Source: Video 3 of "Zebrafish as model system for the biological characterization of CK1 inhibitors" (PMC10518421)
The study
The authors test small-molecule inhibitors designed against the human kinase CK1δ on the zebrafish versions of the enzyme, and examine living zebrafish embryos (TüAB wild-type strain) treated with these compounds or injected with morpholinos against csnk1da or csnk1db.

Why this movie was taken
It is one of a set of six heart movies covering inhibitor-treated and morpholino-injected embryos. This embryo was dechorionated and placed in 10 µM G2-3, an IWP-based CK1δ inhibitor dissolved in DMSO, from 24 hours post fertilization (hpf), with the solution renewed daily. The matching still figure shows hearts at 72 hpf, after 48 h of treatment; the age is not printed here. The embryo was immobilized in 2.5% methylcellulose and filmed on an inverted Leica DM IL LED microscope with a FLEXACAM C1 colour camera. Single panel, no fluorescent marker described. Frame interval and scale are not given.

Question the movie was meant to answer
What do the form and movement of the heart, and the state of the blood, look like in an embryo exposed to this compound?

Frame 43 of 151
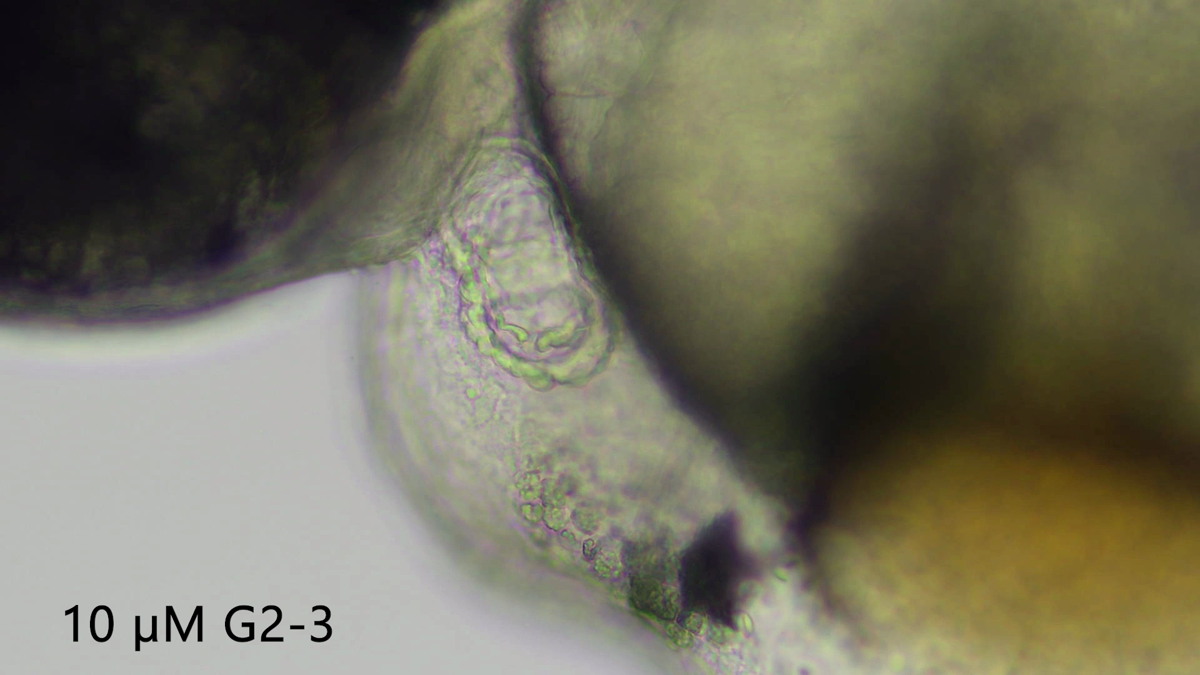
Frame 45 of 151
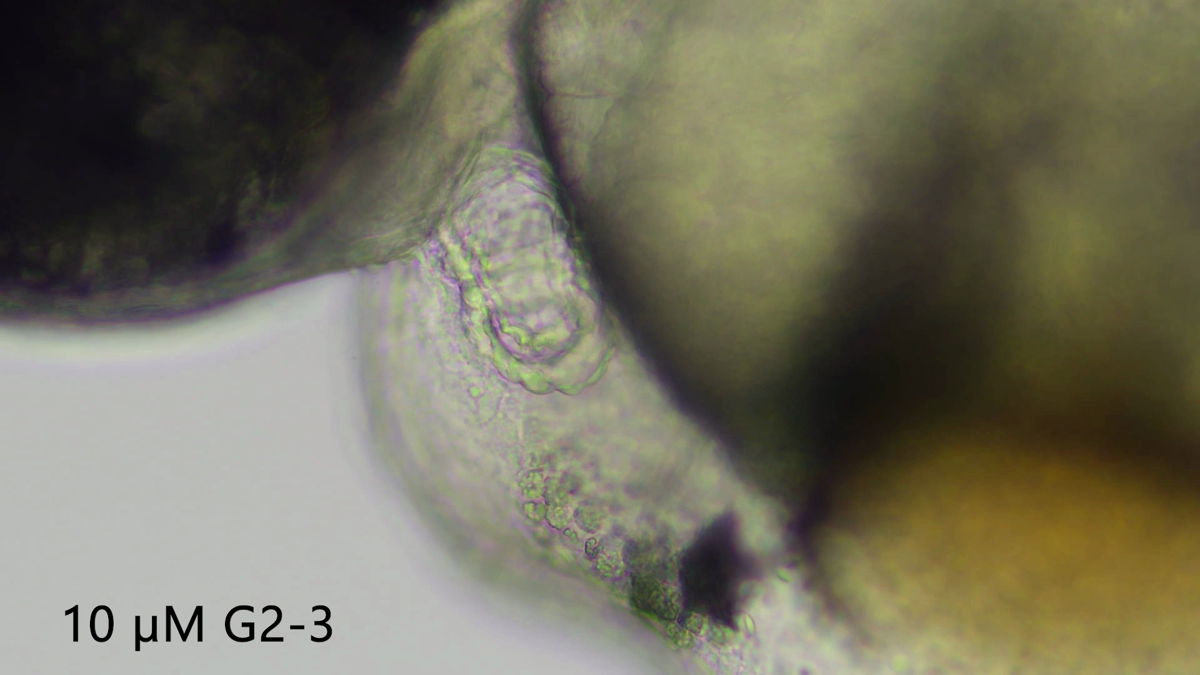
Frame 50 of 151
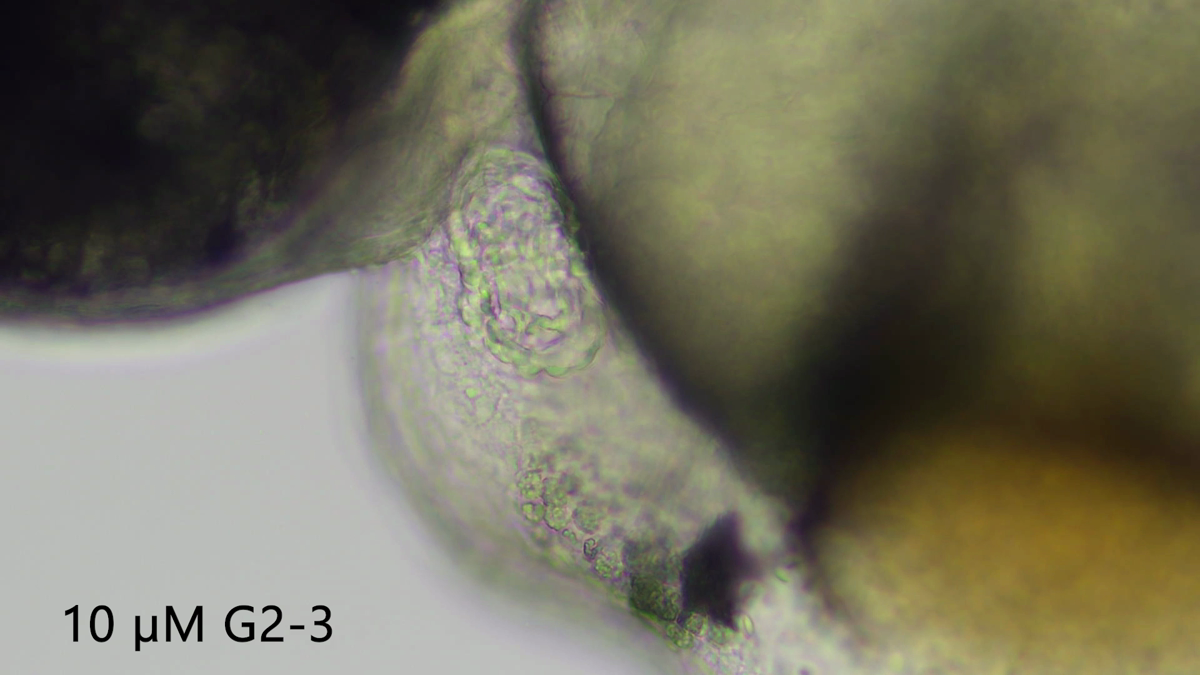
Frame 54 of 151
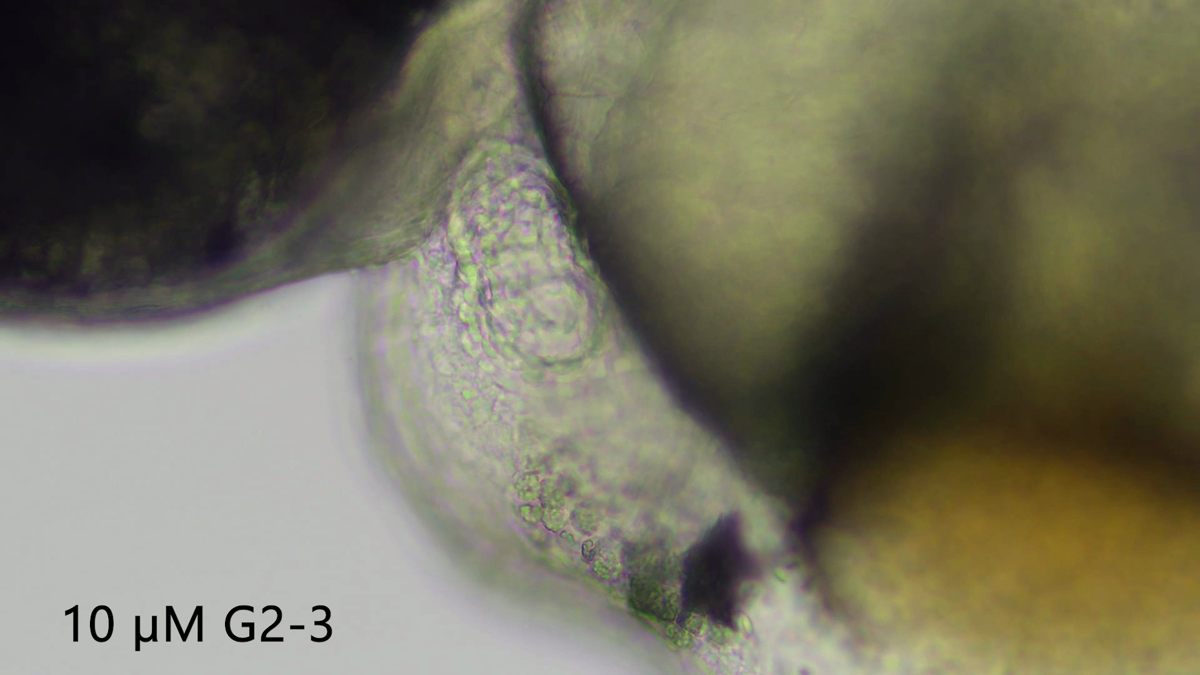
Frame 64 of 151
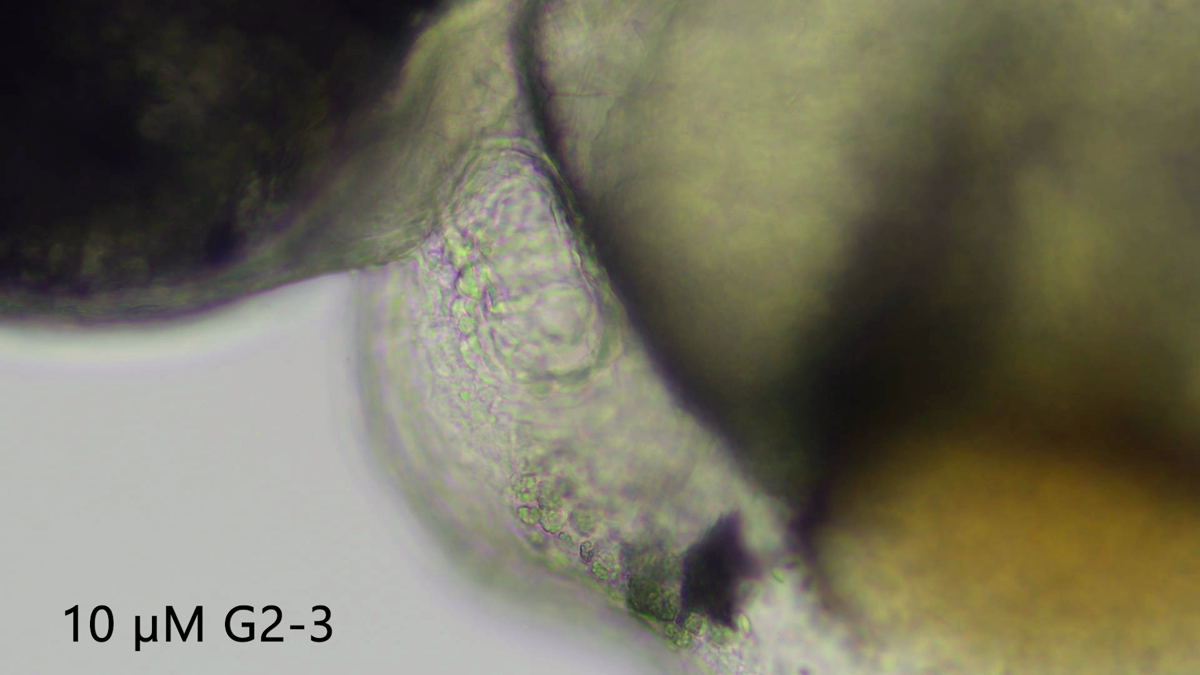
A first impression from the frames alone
Severe but orderly slowing under G2-3 that single-gene knockdown hearts do not share. The frames show three beats with the same lower-first order and the same delay of about six frames. Onset intervals are about 45 and 48 frames, with no dropped second contraction. According to the notes, the single-morpholino hearts beat about every 10 frames, close to controls. Inference: the slowing may reflect inhibition of both paralogues at once, deeper inhibition than knockdown gives, another target of this IWP-based compound, or general toxicity. The unequal intervals differ by about three frames, so they do not look like a normal-rate pacemaker with whole beats blocked.

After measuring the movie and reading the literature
Drug slows the heart; single-gene knockdown does not
In two filmed zebrafish embryos given related kinase-blocking drugs the heart beat at about a quarter and a sixth of the control rate, with its two chambers still contracting in turn, while in two filmed embryos with one copy or the other of the intended target gene knocked down the rate was normal, although the paper argues that drug and knockdown match.

The cause of this slowing is untested: no combined knockdown, inactive analogue, rescue or knockdown-efficiency measurement is available, and there is one embryo per condition.

What is seen is clear. The heart of the embryo kept in 10 µM G2-3 mostly rests. Three full beats begin at frames 41.4, 87.0 and 134.5, giving intervals of 45.6 and 47.5 frames. In each, the yolk-side chamber moves first and a second wave follows about six frames later. I infer atrium then ventricle from position. In the pauses, movement matching the beat is at most 0.24% of a full beat.

The companion films give the contrast. DMSO and control-morpholino hearts beat every 10.9 and 10.4 frames; csnk1da and csnk1db morphants every 9.75 and 10.5, with 14-15 detected beats and no gap longer than 13 frames. G2-2, a chemical relative, gives two ordered beats 65.6 frames apart. So 2 of 2 inhibitor embryos are slow, about 4.4- and 6-fold, and 2 of 2 single morphants are not. Different camera speed is unlikely, since contraction and chamber delay are not stretched to match.

The meaning is narrower than the first reading. Because both chambers fall silent, the fault lies in starting the beat or getting it out of the sinus, not in passing it from atrium to ventricle. Blocked beats upstream are not excluded, because the sinus is not resolved and this embryo's pacemaker rate is unknown.

The paper already reports bradycardia with both compounds. It describes morphant hearts as a slightly weaker version of the same failure and uses that likeness to argue that off-target effects are unlikely. I found no heart-rate numbers. In its own films the most obvious inhibitor effect, the slowed beat, is absent from both morphants. That is the useful point.

It does not prove off-target action. G2-3 suppresses both CK1δ paralogues and much of CK1ε in vitro, at a dose about twenty times its IC50, so combined loss could suffice. Weak knockdown or toxicity near the lethal dose could also produce these films, and the morphants shown may not be typical of the 30 described.

Drug-induced bradycardia is ordinary, and drug-morphant mismatch is a known kind of problem. My searches found no report of this one. Counting heart rate in many morphants is the first test; then combined loss of csnk1da, csnk1db and the ε gene, an inactive analogue, and rescue with a resistant kinase.

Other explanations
1. General toxicity, about 20% as main cause. For: necrosis beginning in some 10 µM embryos and death at 20 µM, cardiac arrest listed for G2-3. Against: ordered full beats in two compounds.
2. Weak knockdown, about 20%: one phenotype, milder in morphants, as the authors say. For: translation-blocking morpholinos, with no efficiency test in the passages I read. Against: morphant periods are not even mildly longer (9.75, 10.5 against 10.4, 10.9).
3. Loss of hindbrain control, the authors' explanation, under 5%: the embryonic heart is largely self-paced at 3 dpf (established knowledge).
4. Different recording speeds, under 3%: contraction and delay are not stretched.
5. AV block with a beating atrium, under 3%: the first chamber is silent.
Overlapping with any cause: sinoatrial exit block instead of a slow pacemaker, 10-15%; unrepresentative embryos, about 15%, mainly for the morphants, because group bradycardia is reported for the inhibitors.

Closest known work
PMC10518421, the source (opened): nearest. Same embryos and same inhibitor bradycardia. Differs: it treats knockdown as a match and gives no rates. Left as new: the measured intervals, the silence of both chambers in the pauses, and the normal rate in 2 of 2 morphant films.
PMC3549995 (opened by keyword): CK1δ/ε inhibitor PF-670462 at 0.5-5 µM abolishes rhythmic locomotion in 5-dpf larvae; no heart findings in the passages returned; different compound and age.
Not opened, search results only: PMC9281569 (HCN4 and zebrafish heart rate), PMC7844309 (zebrafish long QT/hERG), PMC6243390 (terfenadine lowers rate with AV block; here no AV block), PMC4675175 (morphant-mutant disagreement).
No paper found on csnk1d morphant heart rate, or on IWP-type CK1 inhibitors and heart rate other than the source.

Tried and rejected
Rejected: recording-speed difference, stage drift, hidden beats in the pauses, AV block.
Against or limiting my reading: one embryo per condition; G2-2 has a single interval; the G2-3 intervals differ by 2 frames; the delay of 5.5-6 frames is longer than the 4 in csnk1db and G2-2, so slowed conduction under G2-3 is possible but too coarse to claim; the yolk shares the weak pause oscillation; chamber identity is by position; the first spectral test was weak; G2-3 is near its lethal dose; the authors' n=30 groups are described as similar to morphants.
Beats per minute only if 30 fps is assumed: controls 165-173, csnk1da 185, csnk1db 171, G2-3 about 39, G2-2 about 27.

